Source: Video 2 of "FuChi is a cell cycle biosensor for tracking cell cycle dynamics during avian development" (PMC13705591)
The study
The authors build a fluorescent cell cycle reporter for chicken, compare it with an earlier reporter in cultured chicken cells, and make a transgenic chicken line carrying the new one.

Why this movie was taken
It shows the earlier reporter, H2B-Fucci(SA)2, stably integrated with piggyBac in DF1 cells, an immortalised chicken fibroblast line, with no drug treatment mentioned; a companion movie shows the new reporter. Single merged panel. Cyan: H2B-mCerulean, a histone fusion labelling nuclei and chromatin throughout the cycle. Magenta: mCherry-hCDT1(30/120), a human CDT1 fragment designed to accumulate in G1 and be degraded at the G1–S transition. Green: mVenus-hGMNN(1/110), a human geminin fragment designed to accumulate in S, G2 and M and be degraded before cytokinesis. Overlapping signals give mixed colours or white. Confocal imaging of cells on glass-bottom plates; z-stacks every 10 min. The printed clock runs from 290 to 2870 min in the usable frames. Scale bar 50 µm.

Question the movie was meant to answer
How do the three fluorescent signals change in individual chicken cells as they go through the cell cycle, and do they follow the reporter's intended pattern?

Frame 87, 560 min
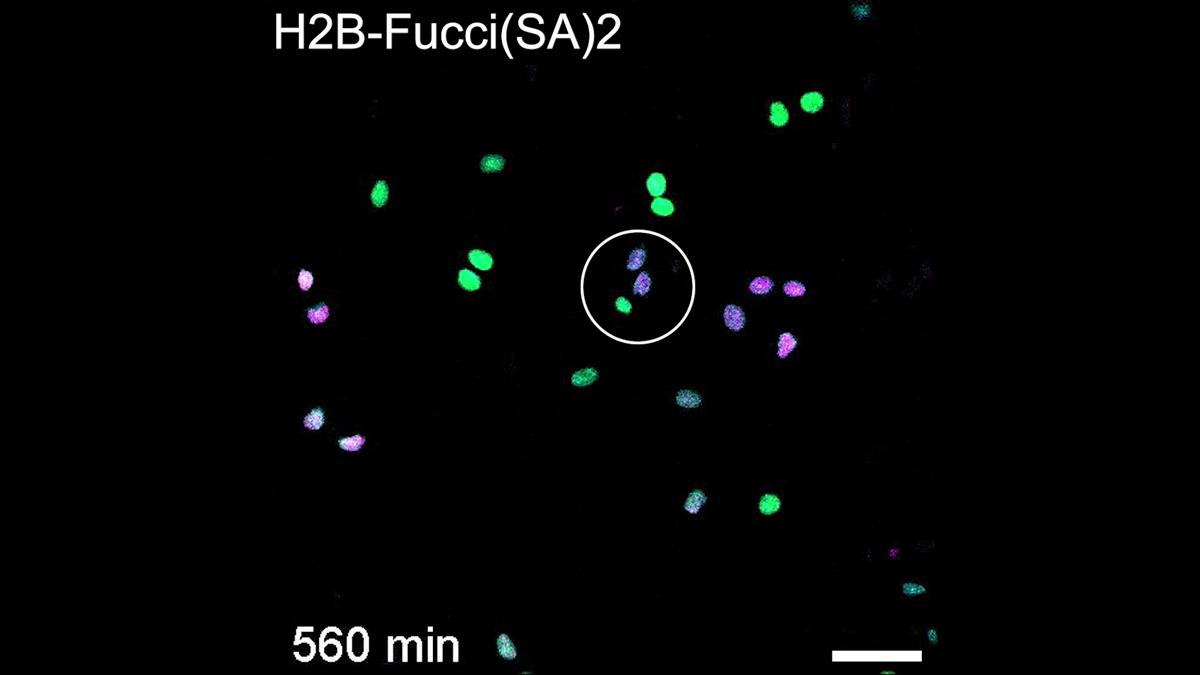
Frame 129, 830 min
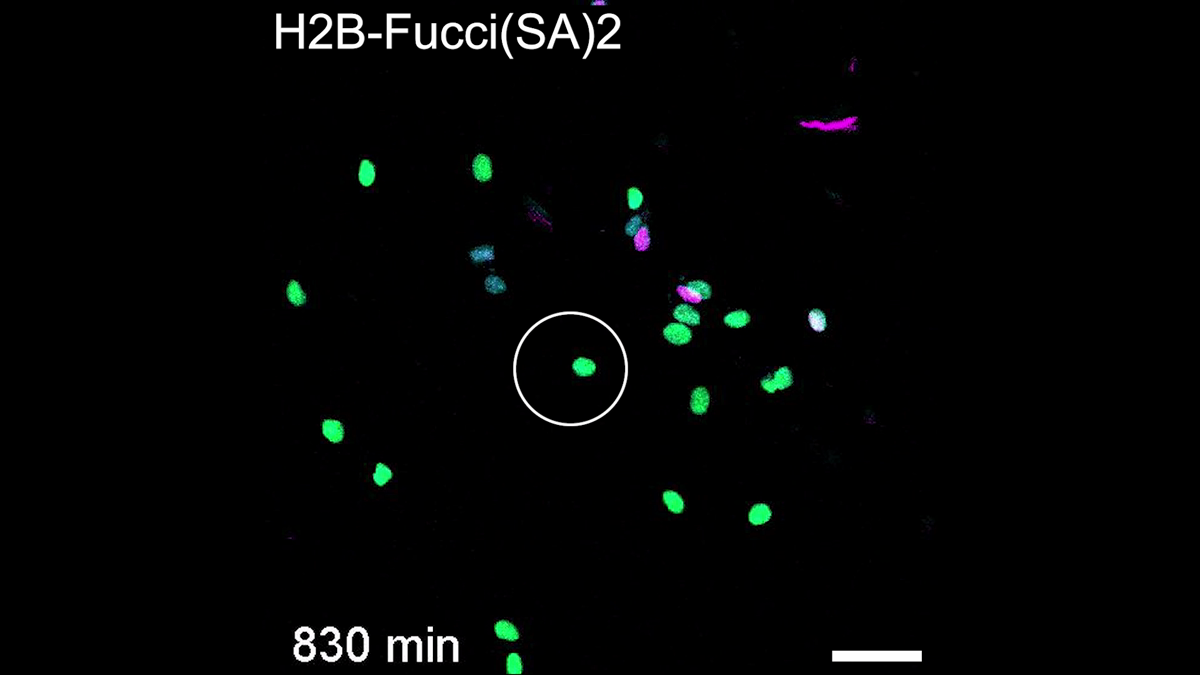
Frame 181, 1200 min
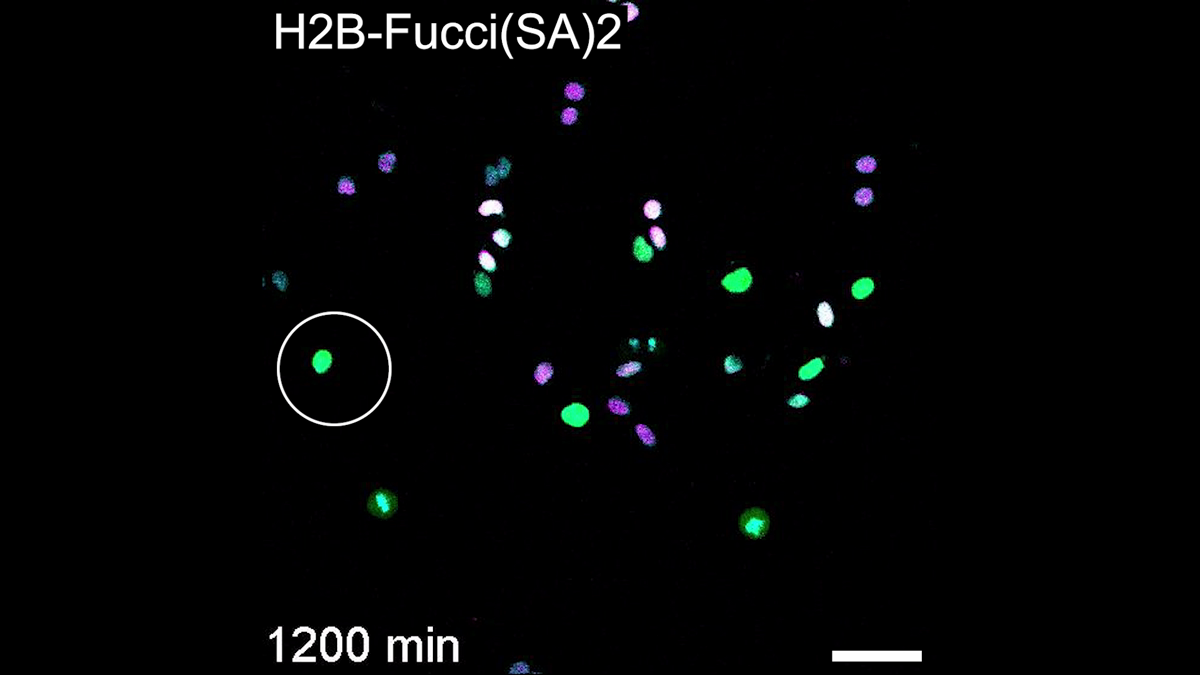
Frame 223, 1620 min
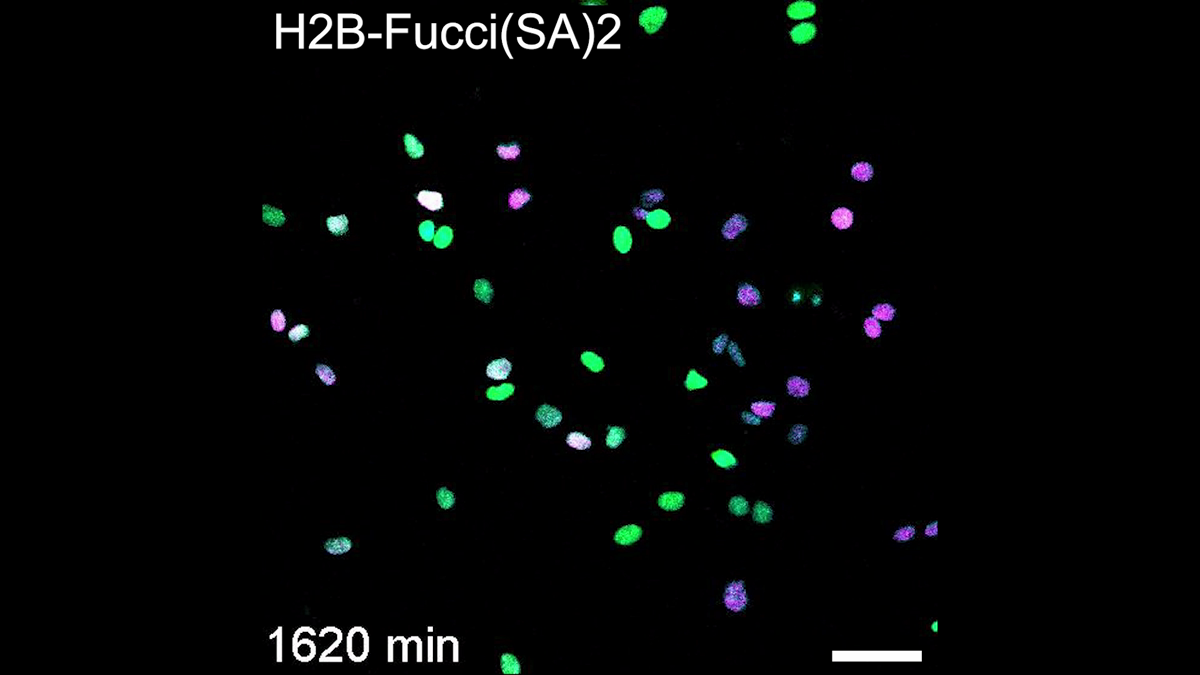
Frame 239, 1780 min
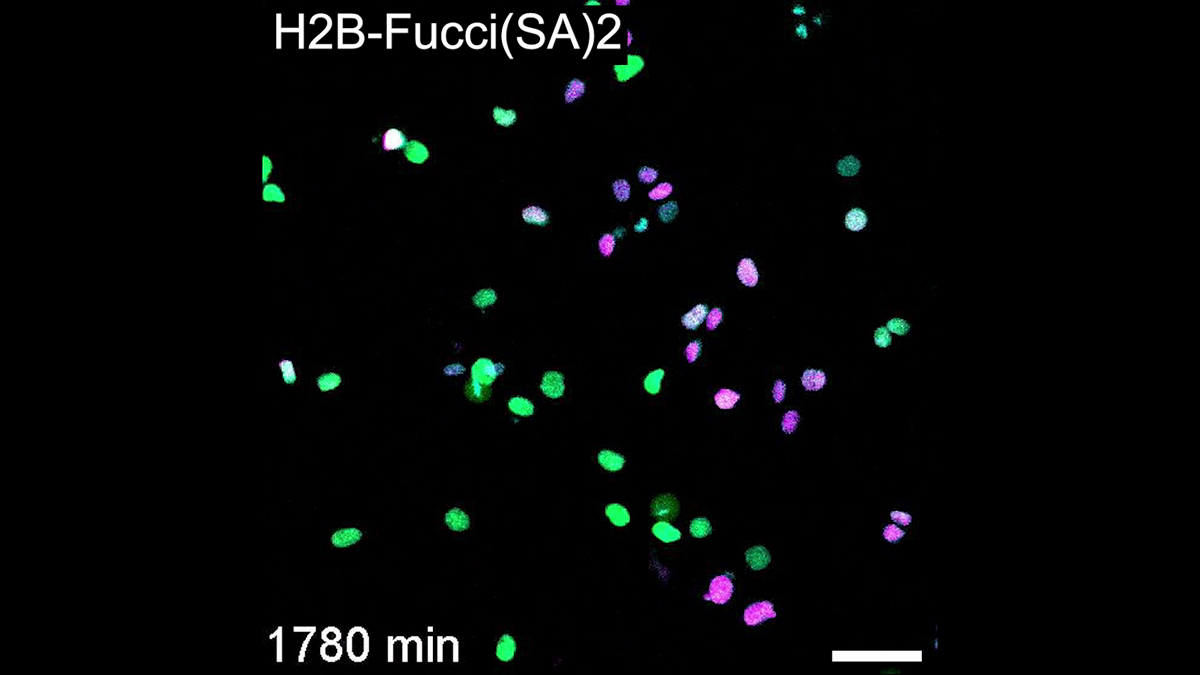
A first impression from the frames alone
Binucleate state may be inherited: one abnormal division yields a new touching pair that re-enters mitosis as one cell. Seen: two touching geminin-rich nuclei become one rounded cell at about 750 min, and three or four H2B masses appear by 800-820. Four neighbouring nuclei lie there by 940. Two of them stay side by side and are both geminin-dominant by 1360-1640 (frames 197-225). At the same place the notes record a touching pair becoming one rounded cell by 1680. Inference: the first division failed to separate all its nuclei, so one product was binucleate and repeated the behaviour. The earlier notes treat 750 and 1680 as independent cases; their positions suggest one lineage. Only two nuclei were in view at 830, so descent of all four is not proven.

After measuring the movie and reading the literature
A two-nucleus cell produces another two-nucleus cell
In one chicken fibroblast lineage, a cell with two nuclei divides abnormally and leaves four nuclei, two of which stay together and enter the next division as one oversized cell 15 hours later, a behaviour already known for human cells.

The mechanism is untested. The movie has no membrane, spindle or centrosome marker, the second division leaves the view before its products appear, and no transmission rate was measured. What follows is one lineage.

Two geminin-rich nuclei travel side by side from frame 36 to 105 and become one rounded cell at frame 106, 750 min. It is unusually large: 1135 px against a median of 644 for 62 detected mitotic cells, exceeded only by the later cell of this lineage. Three H2B masses follow at 790-800 min and four lobes at 810. Only two nuclei are in view for about 30 min; then four of equal size and colour lie in the same place. That all four come from this division is inferred.

From frame 150 two nuclei, P1 and P2, stay within 17 um and change colour together, while D runs about four hours ahead and W is still double positive at the end. Two of six tracker settings, and a separate automatic tracker, exchanged P2 with D; the labelled frames and D's lower brightness resolve this in favour of the pair. Synchrony alone proves little, since other close pairs are about as synchronous. The strong evidence is frame 228 (1670 min), where both nuclei lie inside one rounding cell, and 229-230, where there is one chromosome mass in the largest mitotic cell measured, 1257 px.

So the reader's link between the two mitoses, 920 min apart, very probably holds: 1 of 1 binucleate mitosis with visible products left a binucleate descendant. "Repeated the behaviour" is shown for entry into mitosis, not for its outcome. Failed cleavage cannot be told from re-fusion.

S1, with the other reporter, has one scorable relative: a multinucleate cell rounds as one with a Y-shaped chromosome mass, shows three masses and becomes a rosette of about eight nuclei. The H2B construct is therefore not required, but two hand-picked events give no rate.

The source text, Fig 2 legend, S1 Fig and four review files do not mention it where searched; the Fig 2 image could not be opened. In human cells it is known: binucleate cells give binucleate cells again, and daughters of multipolar mitoses fuse into multinucleate cells. What is left as new is the setting, chicken DF1 cells with no drug mentioned: a caveat for users of this line rather than a new mechanism.

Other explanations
1. Two mononucleate sisters stay close and fuse later. For: no membrane marker; nuclei up to 17 um apart; synchrony does not exclude it. Against: they never leave each other from frame 150. About 15%; early re-fusion cannot be told from furrow regression.
2. Two separate neighbours, one hidden when the other rounds. Against: both nuclei in one cytoplasm at 228; 1257 px against a median of 644. About 2%.
3. The left-hand two nuclei moved in while out of focus at 129-133. For: cells do enter and leave the plane here. Against: four lobes at 127, same place and colour on return. About 8-10%.
4. Engulfment. Against: equal nuclei, same cycle timing. Under 2%.
5. Tracking swap makes the pair. For: two of six settings swap P2 and D. Against: labelled frames and brightness resolve it. About 2%.
6. Repeated frames: excluded.
7. H2B-reporter toxicity as cause: one such cell also occurs with the H1.0 reporter, so not needed; transfection, selection or light not excluded.

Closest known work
Nearest: PMC5355243 (opened in passages). Long-term imaging of asbestos-treated human HBEC and MeT5A cells; sources of binucleate cells include cytokinesis failure from mitoses of binucleated cells and incomplete multipolar mitoses; binucleate cells gave binucleate cells again in 32% and 44% of bipolar mitoses, against 29% and 30% for treated mononucleate cells (so with wide errors, little more than the base rate). Same: the claim, with counts. Differs: human, asbestos.
PMC4891019 (opened in passages): multinucleate cells enter multipolar mitosis and daughters often fuse into new bi- or multinucleate cells. Human, chrysotile.
PMC13267767 (opened in part): HCT116 after induced genome doubling; daughters of tri- and tetrapolar segregation often fuse into multinuclear daughters; viability falls. Human, drug-induced.
PMC6721694 (opened in passages): multipolar divisions in heated human cancer cells; 0.59% and 1.37% in controls.
LEFT AS NEW: only that it occurs in chicken DF1 cells with no drug treatment mentioned. Two searches for DF1 or chicken fibroblasts found no such report (titles and openings only).

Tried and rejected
Synchrony as proof of shared cytoplasm: dropped; other close pairs are about as synchronous. Proximity could not be fairly compared with ordinary sisters either: only 14 of 29 nuclei (from frame 150) and 16 of 31 (from 181) survived automatic tracking, touching nuclei are lost most often, and this tracker swapped P2 with D.
Second mitosis: a metaphase nearby at frame 242 has 508 px, against 1194 at frame 230, so it is unlikely to be the same cell; no outcome claimed.
Another large mitosis (899 px, frames 206-208) came from one large nucleus and gave two nuclei.
Early S1 event not counted: gap and over 100 px jump.
Origin of the first pair unknown: it appears double positive at frame 36.
The mitosis detector needs a visible halo and misses some cells; first-pass hits on the annotation circle were removed by area limits. No census of touching pairs or of binucleate products of ordinary mitoses.

